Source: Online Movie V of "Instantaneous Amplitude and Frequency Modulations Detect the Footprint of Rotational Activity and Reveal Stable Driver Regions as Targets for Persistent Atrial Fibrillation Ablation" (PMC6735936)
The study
The authors test whether frequency and amplitude changes in a single electrical signal can reveal nearby rotating activity, using computer simulations, isolated sheep hearts, live pigs and patients.

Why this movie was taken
It appears to belong to the set comparing the single-signal algorithm with phase mapping. An explanted, Langendorff-perfused heart from a sheep with pacing-induced persistent fibrillation is filmed on the epicardium of the left atrial free wall. Di-4-ANEPPS reports membrane voltage; blebbistatin suppresses contraction. Colour, laid over a still view of the tissue, appears to show action-potential phase; no colour key is visible. In the paper's figures, white circles mark phase singularities (points where all phases converge) and white + marks algorithm-positive pixels; such marks may appear here. Black corners are probably masked. Single panel; printed clock 0 to 4942 ms. No scale bar; pixels about 0.43-0.62 mm apart.

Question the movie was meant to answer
How does electrical activation travel across this atrial surface over time, and where, if anywhere, are pixels marked?

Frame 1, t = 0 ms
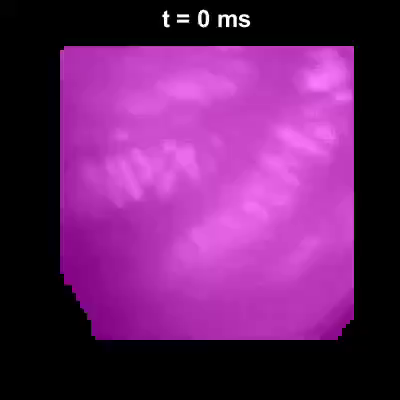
The left atrial free wall is a thin sheet of myocytes joined by gap junctions, so an action potential in one cell passes current to its neighbours and activation spreads as a wave with a refractory tail. In sinus rhythm each beat crosses the atrium once and dies out. Sustained rapid pacing remodels the tissue: in other tachypaced sheep it shortened refractoriness, and the animals that developed stable fibrillation also had slower atrial conduction and more endomysial fibrosis (PMC13602041). Such changes let waves re-enter tissue that has already recovered. The perfused heart keeps fibrillating outside the body, while blebbistatin uncouples contraction so that di-4-ANEPPS reports voltage with little motion. The experiment asks whether waves here sweep across, break up or rotate about a pivot, and whether the single-signal algorithm marks pixels near any pivot.

At 0 ms almost the whole mapped epicardium shares one phase, with no wavefront crossing it and no point where phases converge; neither circles nor + marks appear. The light and dark texture belongs to the still tissue view, not to voltage. Without a key I cannot say whether these myocytes are resting, depolarized or repolarizing. A fibrillating sheet this wide is unlikely to sit at one phase everywhere, and phase estimates are least reliable at the start of a recording, so the uniformity says little about where the waves are.

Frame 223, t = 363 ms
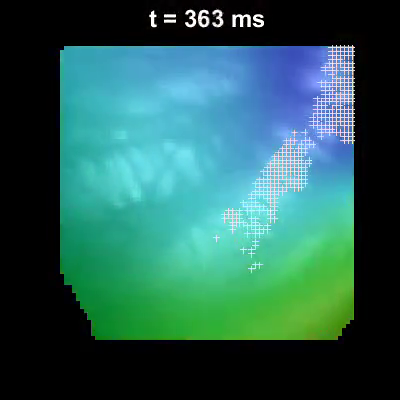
The left atrial sheet is firing repetitively and in order: a wave enters at the upper corner of the side edge about every 118 ms (roughly 8.5 Hz), starting near 30, 150 and 270 ms, and leaves at the lower margin 50–75 ms later. Each cycle keeps much the same gradient, and the lower side-edge corner, about half a cycle behind, is usually last. Activation crosses the upper sheet at roughly 1 m/s but runs down the side edge at only about 0.3–0.5 m/s, so conduction there is already slow in every beat.

Phase at the very start is not trustworthy: most of the sheet appears to advance by nearly half a cycle between 0 and 8 ms, which tissue firing at this rate cannot do. A single singularity circle is marked near the leading corner at 8 ms during that settling and is gone by 17 ms, so it is weak evidence for a pivot. From then on phases do not converge anywhere in the map, and each wave passes without turning.

The algorithm first flags the leading edge at about 290 ms, fills that patch by 305 ms and extends a band inward by 330 ms. Its signals probably show changing frequency and amplitude, perhaps from a drifting rotor beyond the field, but irregular conduction or overlapping deeper waves could also do this. Earlier absence of marks may only mean the algorithm needs several beats.

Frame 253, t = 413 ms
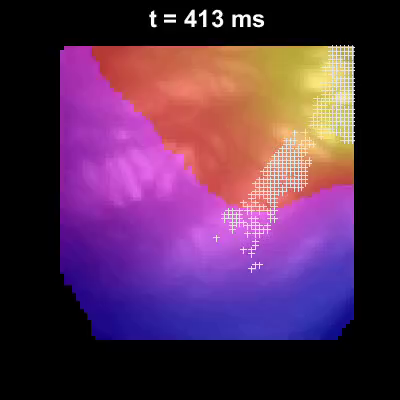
The left atrial sheet carries another wave along the same route as the three before it, from the leading edge flagged by the algorithm toward the lower margin. The contour of a single phase first appears at that corner by 396 ms and reaches deep into the map by 413 ms, without curling back. That contour is where the phase scale wraps, so it tracks the wave but need not mark the upstroke.

Conduction is uneven: the contour sweeps across the upper sheet at roughly 1.0–1.5 m/s, but along the adjacent side edge at only about 0.2 m/s. Fibre direction, patchy fibrosis or incomplete recovery could slow the current there, while an obliquely surfacing deeper wave could inflate the fast value.

The front therefore bends into a blunt V, and the unchanged + band lies near its bend. This favours uneven conduction as one source of the flagged signals, but a rotor outside the field remains possible. No phases converge and no circles appear.

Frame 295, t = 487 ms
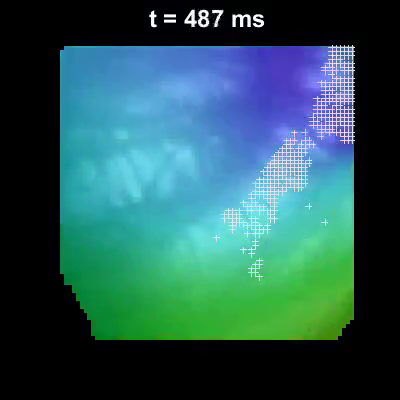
The left atrial wave runs to completion and leaves at the lower margin: the blunt V flattens into a broad front by 429 ms, and the wrap contour is last seen toward the lower corner on the slow side, gone by 454 ms. The front never curls back, so this cycle is a passing wave, with no pivot or circle in the map.

Conduction along the slow side recovers to roughly 0.4–0.5 m/s farther down, so the delay is probably local. Phase still changes steeply just below the upper + patch at 487 ms, consistent with persistently weaker coupling, fibrosis or incomplete recovery there. Two isolated + marks appear on this side by 454 ms, modestly strengthening the link to uneven conduction.

The sheet then advances in the same order toward its next wrap. Refining my earlier account, the most advanced tissue lies just beside the upper patch, so its flagged pixels may border the leading site rather than be it.

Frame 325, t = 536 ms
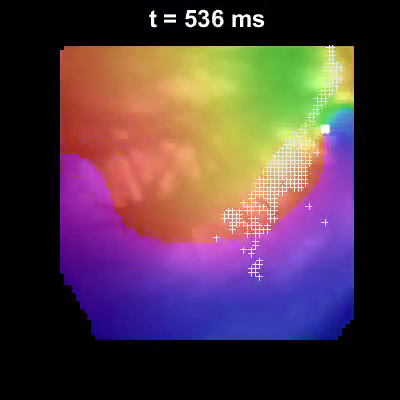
A pivot now forms in the left atrial sheet: this wave no longer simply passes but turns. By 503 ms the next cycle starts at the side edge, within the lower upper patch, so contrary to my last note flagged pixels did include the earliest visible site. Activation spreads across the upper sheet but not directly into the less advanced tissue just below. It reaches that tissue by going around, counterclockwise; by 528 ms the front's inner end is anchored where phases converge.

The singularity marker appears at the edge by 512 ms and drifts inward roughly 2–3 mm by 536 ms. A rotor may be entering from outside, or the front may have broken where conduction was slow. Less than a full turn is seen, so sustained rotation is unproven.

Most of the + band preceded the pivot and lies beside it, while the upper patch shrinks to a strip leading toward it. This strengthens the link between flagged signals and nearby rotation, though uneven conduction could produce both.

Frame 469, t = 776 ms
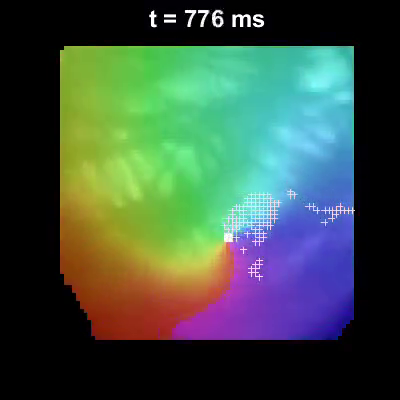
A rotor now turns within the left atrial sheet, after a brief failure to establish itself. At 545–553 ms a second singularity of opposite rotation sits a few millimetres edgeward of the first; the two meet by 561 ms and both are gone at 569–578 ms. This is how counter-rotating wave ends cancel when a broken front rejoins. At 586 ms a similar pair opens at nearly the same place, and from 594 ms only the counterclockwise pivot remains, so the same weak spot probably broke the next wave. From 611 to 776 ms the wrap contour swings counterclockwise through roughly one and a half turns, near 110 ms each. The myocytes are therefore being re-excited by a circulating wave, at about the rate already seen, which suggests that related rotation, perhaps outside the map, may have driven the earlier cycles.

The pivot is not fixed. It migrates roughly 12–17 mm down the flagged band, pausing and doubling back near 693–734 ms within the lower patch. Slow, poorly coupled or incompletely recovered tissue probably guides it.

Much of this path was flagged by 363 ms, then loses marks behind the pivot while the patch around it persists, strengthening the link to rotation. Either the tissue predisposes to pivoting or the algorithm's analysis window includes later beats. A row of marks appearing at the side edge by about 730 ms lies away from the pivot.

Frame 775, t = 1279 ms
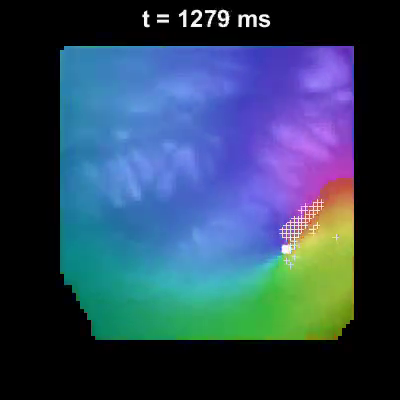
The rotor sustains itself: myocytes around the pivot are re-excited by a wave that keeps turning counterclockwise, about four and a half turns from 776 to 1279 ms, near 113 ms each. Almost the same phase patterns return 338 ms apart, three cycles later, and a single pivot stays in view throughout.

The pivot reverses its drift, moving roughly 9–13 mm back toward the side edge by 1023 ms. It then lingers within an area about 4–6 mm across through 1196 ms, edging outward and back, before shifting about 4–6 mm inward and down. It is probably a meandering core loosely held by poorly coupled or slowly recovering tissue. A tongue of the front leads at the same outer site at 858 and 1196 ms, suggesting fixed structure also shapes conduction.

Algorithm marks consolidate beside the pivot, falling to less than half their number, as outlying ones disappear. The edge row I placed away from it was flagged before the pivot reached its inner end around 1000–1023 ms. This strengthens the link to rotation, without excluding shared abnormal tissue.

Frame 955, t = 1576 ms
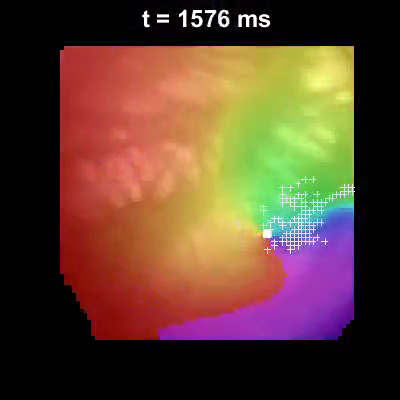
The rotor persists, but its drift makes different tissue fire at different rates. Myocytes in the upper sheet complete about two and a third counterclockwise turns in 297 ms, near 127 ms each against 113 ms before, while the lower side-edge corner completes more than two and a half, with one interval as short as 97 ms. As the pivot moves toward that corner it probably shortens the delay to tissue ahead and lengthens it behind, a Doppler-like shift of the kind a frequency-based algorithm could detect.

The pivot still meanders: it drifts about 3.5–5 mm toward the side edge by 1378 ms, shifts upward by 1477 ms, then moves about 6–9 mm inward by 1576 ms, beyond the main flagged band. A wandering core may also lengthen the path, or the wave may be turning through less recovered tissue; these frames cannot separate them.

Algorithm marks reorganize into a band between pivot and edge, largely along crowded phases that suggest slow conduction. A few pixels flagged by 1378 ms lie within about 1–2 mm of the pivot's position 200 ms later, but the pivot had also passed within about 2 mm of that place near 1270–1287 ms, so these flags could reflect the earlier visit. An upper cluster also stays flagged some distance from the pivot, so the marks indicate a neighbourhood rather than the pivot itself.

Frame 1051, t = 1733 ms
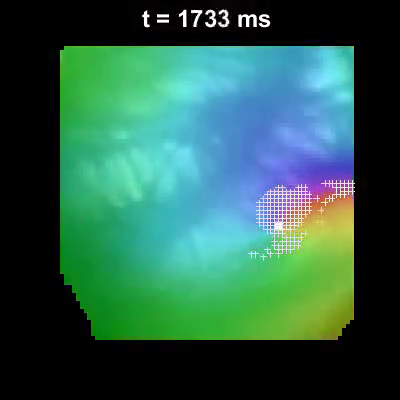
The rotor survives a brief breakdown of its circuit. At 1617–1625 ms a second singularity of opposite rotation appears edgeward of the original and closes to within 4–5 mm; at 1634–1642 ms no singularity is marked at all, and by 1650 ms a similar pair has opened 3–5 mm apart. The counter-rotating wave ends probably cancelled and the next front broke again at the same place. Between the new pair, activation emerges as a small island in the upper tissue at 1650 ms and spreads across much of the upper sheet by 1683 ms. Myocytes along the crowded band were probably blocked or too slow near the edge, so current passed through a gap flanked by counter-rotating pivots, as in figure-of-eight re-entry. Phase errors in this steep zone remain possible, because conduction block can itself create false singularities in phase maps (PMC13705599).

The second pivot slides to the edge and is gone by 1683 ms; the counterclockwise one persists, and its front again reaches the edge by 1733 ms without splitting. Similar patterns recur after about 108 ms, so the earlier slowing was temporary.

A dense 6–9 mm patch of marks appears by 1667 ms over the breakout site, touching the pivot. This links flags to disturbed conduction as well as rotation.

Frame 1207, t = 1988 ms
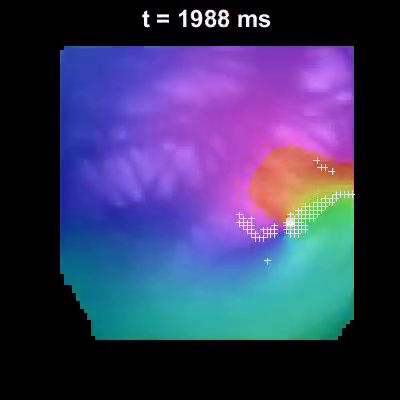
The rotor settles after its disturbance. Myocytes around the pivot are re-excited for about two and a third more counterclockwise turns, near 110 ms each, and each front stays continuous with no second singularity. The pivot wanders within an area about 4–6 mm across, suggesting that poorly coupled or slowly recovering tissue holds the core loosely.

Conduction stays uneven around the circuit: phases crowd between pivot and edge, then spread out over the upper sheet. At 1865 and 1988 ms, the front bulges into that sheet at about the site of the 1650 ms breakout, now joined to the edge. Fixed structure could make this a preferred exit from the slow zone, although the bulge also lies where the front leaves the nearby pivot.

The dense patch of marks outlasts the disturbance, then vanishes between 1865 and 1889 ms. A band along the crowded phases and a small inner arc replace it, still touching the pivot. This stepwise change suggests analysis over successive beats or windows, so mark timing cannot be matched precisely to single events.

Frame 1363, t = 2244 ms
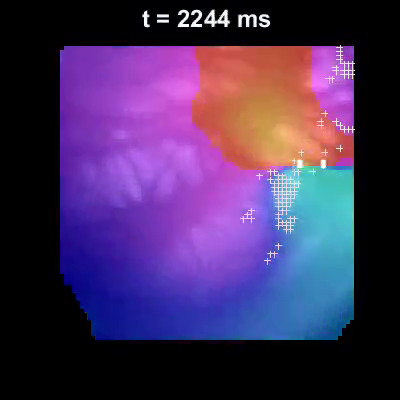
The rotor loses its settled core, and its circuit again splits near the side edge. Myocytes around the pivot complete about two counterclockwise turns, slowing to roughly 120 ms each. The pivot moves some 6–8 mm upward and edgeward between 2079 and 2120 ms, so any tissue hold was temporary, stays within about 3 mm until 2195 ms, then climbs another 5–7 mm from about 2203 to 2244 ms.

There, a second singularity of opposite rotation lies about 3–4 mm edgeward, again resembling figure-of-eight re-entry. Activation first enters the upper tissue right beside the pivot at 2228–2236 ms and spreads broadly over the upper sheet while the upper corner lags, so current probably leaked through there. Its most advanced part at 2244 ms lies several millimetres beyond the pair, so some may also have surfaced from deeper fibres. Phase errors remain possible, since tissue on the two sides is then nearly half a cycle apart.

The old band largely vanishes by 2096 ms; a new patch appears by 2162 ms and grows into a wedge reaching the pivot. Pixels beside the second singularity were flagged by 1988 ms, and the lagging corner by 2162 ms, so flags again accompany both rotation and disturbed conduction.

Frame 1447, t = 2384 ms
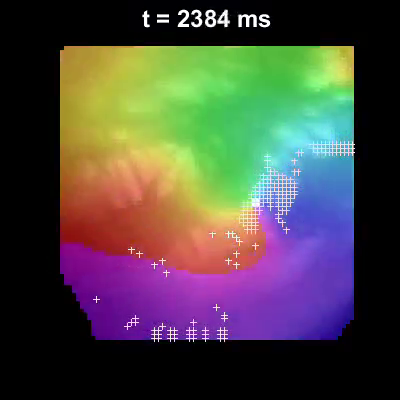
The rotor survives this split as well, but its pivot is lost for a moment: no singularity is marked at 2252–2261 ms, and at 2269 ms several markers lie in a row along a sharp line reaching the side edge, where tissue nearly half a cycle apart meets. The line probably reflects conduction block with ambiguous phase rather than many rotors. In other work, block lines of this kind produce false singularities in ordinary phase maps (PMC13705599), making the earlier figure-of-eight reading less certain. The mismatch eases after about 2294 ms, and a single counterclockwise pivot is again marked. By 2343 ms a continuous, graded front crosses this zone into the upper sheet, so current probably passes again, though the upper corner still lags. Similar patterns return after about 116 ms.

The pivot drifts roughly 9–12 mm inward and downward from 2294 to 2384 ms, past the wedge of marks. Three isolated pixels were flagged by 2244 ms, about 140 ms before it arrived beside them. An edge row of marks appears just above the line by 2252 ms, consistent with disturbed conduction. Others, by 2310 ms, lie at the lower margin in smoothly graded tissue far from the pivot, so not every flag indicates nearby rotation.

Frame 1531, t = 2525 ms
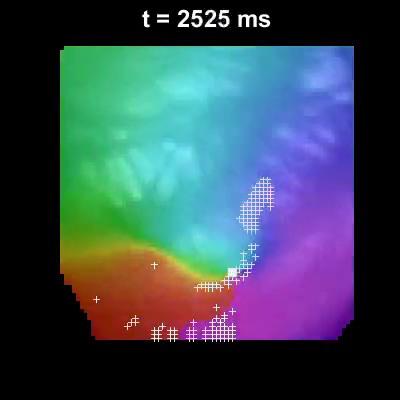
The rotor outlives its disturbed circuit but leaves its core. Myocytes around the pivot complete about one and a quarter counterclockwise turns, near 110–115 ms each. The upper corner, which had lagged, gains almost a whole cycle between 2368 and 2434 ms, and an opposite singularity is marked there at 2401 ms alone. Beats only about 56 ms apart are barely plausible, so this is probably a phase slip as a weakly activated region rejoins the circuit. By 2434 ms one continuous front reaches the side edge and that corner, then crosses the upper sheet at roughly 0.5–0.9 m/s. The earlier block was therefore transient, as expected of tissue still recovering, perhaps on a fixed weak spot.

The pivot stays within about 3–5 mm until 2475 ms, then moves some 8–11 mm down and inward by 2525 ms. Phases crowd beside it there, so the front's inner end probably met slow or unrecovered tissue and had to turn lower.

The edge row of marks disappears by 2467 ms, after conduction there smooths. Isolated pixels flagged by 2384 ms lie within 1–2 mm of the pivot's new position, about 140 ms ahead, at a site it had not visited before. The lower-margin cluster thickened by 2434 ms, before the pivot approached within about 5–7 mm, so calling those flags unrelated to nearby rotation may have been premature.

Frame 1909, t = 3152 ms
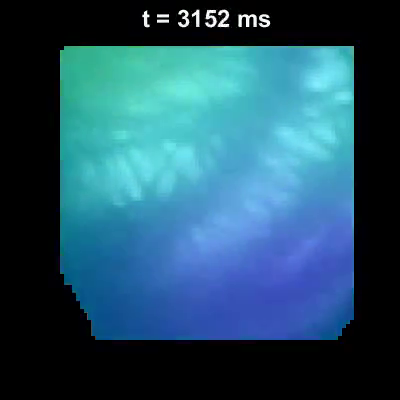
The rotor is driven out of the mapped atrial sheet by jumping along a line of block, and activation returns to passing waves. At 2533 ms new singularities appear far along the steeply crowded phases, the old pivot vanishes, and for 2541–2558 ms the counterclockwise pivot sits some 8–12 mm inward. It is back near its former place by 2566–2607 ms, then jumps inward again to the lower sheet by 2624–2632 ms. Such leaps are probably the free wave end relocating to whichever end of the blocked line conducts, rather than smooth travel. The pivot then moves back along and down toward the lower margin; it is last marked at 2690 ms, about 2–3 mm from that border, and is absent from 2698 ms. Phases still crowd at the margin at 2838 ms, so it probably crossed and kept turning just outside, although termination is possible.

The myocytes keep firing, slowing to roughly 125 ms per cycle. The lower side-edge tissue now leads and the opposite upper corner lags by about 35–40 ms, unlike the earliest waves. By 3045 ms the gradient is smooth.

The wedge of marks is gone by 2632 ms. Lower-margin flags condense near the likely exit by 2731 ms, then disappear by about 2970 ms. Their early appearance therefore probably did relate to the approaching pivot, and their loss in smoothly conducting tissue shows that rapid firing alone does not trigger flags.

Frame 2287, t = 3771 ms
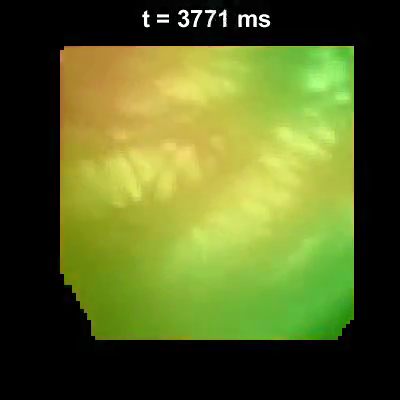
The left atrial sheet keeps fibrillating as a passive recipient of passing waves, with no rotor in the map. Its myocytes complete about four and a half cycles in 619 ms, but not evenly: intervals stay near 125 ms until about 3460 ms, then two longer ones of roughly 140 and 145 ms follow. A driver outside the map may have moved farther away or lengthened its circuit, or another source may have taken over; this view cannot distinguish them.

The lower tissue mostly leads. At 3441 ms a wave emerges from the middle of the lower margin, and by 3457 ms its front spans the whole width without a free end, travelling upward. By 3729 ms the pattern changes: activation appears separately at the lower side-edge corner and at the upper corner on that edge, and at 3738 ms a third patch fires ahead of the fronts on the opposite side. Separate early patches suggest several entries, or current surfacing from deeper fibres; in models of human atria, epicardial fibrosis increases such breakthroughs (PMC7047215). Most of the sheet fires within about 17–24 ms.

No circles or + marks appear. With over 600 ms of beats available, start-up delay cannot explain the silence, strengthening the link between flags and nearby rotation or disturbed conduction.

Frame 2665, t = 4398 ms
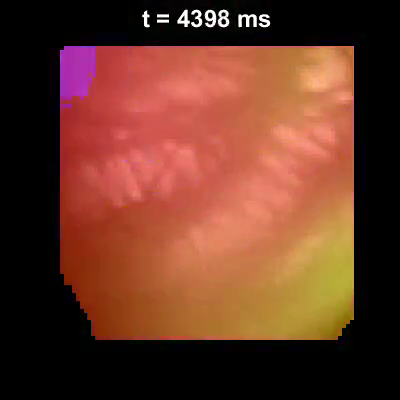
The left atrial sheet is still driven by passing waves rather than a rotor in the map, and those waves now reach it from two places. Its myocytes complete nearly five cycles in 627 ms. The first intervals shorten again to about 125 ms, so the long beats before were not a lasting change, and the later ones lengthen gradually to nearly 140 ms.

Activation order largely holds from beat to beat: tissue near both corners of the side edge leads and the opposite upper corner lags. At 4249 and 4389 ms separate early patches at the lower side-edge tissue and the upper corner are divided by later tissue, and they then merge into one front. The advanced upper corner noted at 3771 ms is therefore a repeated second entry, either from outside or surfacing from deeper fibres. At 4398 ms only the lagging corner has yet to cross the phase wrap, behind a boundary without a free end. The whole sheet is crossed in about 18–25 ms, which implies 2 m/s or more for a single wave. Surface conduction alone is unlikely to be that fast, so two entries fit better, although phase is not linear in time.

No circles or + marks appear, extending the algorithm's silence during orderly conduction.

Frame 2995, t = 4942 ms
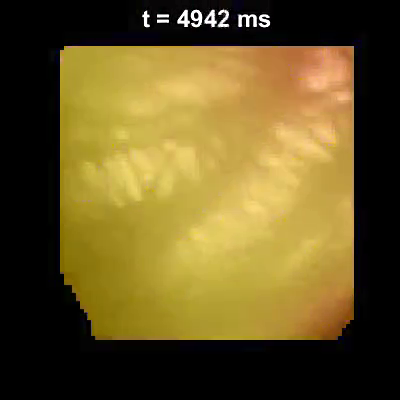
The left atrial sheet ends the recording still fibrillating, crossed by passing waves with no visible rotor. Its myocytes complete about three and a fifth cycles in the 453 ms to 4851 ms, with intervals of roughly 140–150 ms, the slowest sustained rhythm of the recording. The source driving the sheet may be circulating over a longer path, or farther away with some beats failing to arrive.

Tissue along the side edge keeps leading: at 4670 ms its lower part alone has crossed the phase wrap, behind a boundary without a free end, and by 4678 ms the front extends along the whole edge. From about 4800 ms the upper middle lags instead of the opposite corner, so entry may be shifting. In the last 100 ms phase speeds up, reaching an implausible pace in the final frames, and at 4942 ms the sheet is nearly uniform with both side-edge corners lagging; this probably reflects unreliable phase at the recording's end rather than faster firing.

No circles or + marks appear, so flags stay absent during orderly conduction, whereas earlier they accompanied rotation and disturbed conduction.

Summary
Gap-junction-coupled atrial myocytes pass activation to recovered neighbours, so a wave that meets slow or unrecovered tissue can turn and re-excite its own path. Until 487 ms, waves entered the left atrial sheet at the upper side edge and crossed it about every 118 ms, slowly along that edge but without curling back. From 503 to 536 ms a front hooked around a delayed region and a singularity appeared. It met an opposite one and vanished at 569–578 ms, a similar pair opened at 586 ms, and from 594 to 2690 ms a counterclockwise rotor turned roughly 18 times, at about 104–127 ms per turn. Its core meandered over many millimetres, pausing at times. The circuit apparently broke near the edge at 1617–1675 and 2244–2277 ms, each time with the pivot briefly unmarked, then closed again. From 2533 ms the pivot jumped back and forth along a line of crowded phases, reached the lower margin and was last marked at 2690 ms; it probably crossed that border, although it may have ended. Passing waves continued, often from two entries, with cycles varying from about 125 to 150 ms. The phases at 0–8 ms, including one brief singularity, and in the final frames are probably unreliable.

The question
The movie answers it partly. Activation passes across until 487 ms, rotates within the sheet for about two seconds (536, 1733 and 2525 ms show the pivot), then passes across again. The algorithm marks pixels from about 290 ms, mostly in bands and patches near the pivot or along its path: half lie within roughly 5–7 mm of it, whereas half of all mapped pixels lie within roughly 16–23 mm. Marks are gone by about 2970 ms and stay absent through 4942 ms, despite continued fibrillation. This supports an association with nearby rotation, but slow or blocked conduction occurs in the same places, some marks lie far from any pivot, and the analysis window is unknown. Accuracy and cause therefore remain open.

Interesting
1. Some pixels were flagged about 140 ms before the pivot reached tissue it had never visited (2384→2525 ms), but flags do not consistently lead. Of newly flagged pixels, about 54% had the pivot pass within roughly 2 mm in the next 250 ms and 45% in the preceding 250 ms, against about 5% each for random sites. The tissue may conduct abnormally and attract pivots, or the window may include earlier and later beats. The association is fairly sure, its meaning is not. Rerun the algorithm using past samples only, with shuffled pivot paths as controls.

2. Activation repeatedly bulged into the upper sheet at about one site (1650, 1865, 1988 ms), beside crowded phases. Fixed fibrosis or fibre architecture could create a slow zone with a preferred exit, deeper fibres could surface there, or the bulge may simply follow the nearby pivot. Moderately sure of the recurrence. Pace from several directions, map the endocardium simultaneously, then register histology and connexin staining.

3. Cycles lengthened from about 113 ms during rotation to 125 ms after the pivot left, reached 140–145 ms, shortened to 125 ms near 3800 ms, then lengthened to 140–150 ms. The rotor may have driven the local rate, then drifted away with changing distance or some beats blocked, or a slower source took over. Slower firing after the rotor left is sure, the cause is not. Map both atria panoramically, compare dominant frequencies and ablate candidate sources.

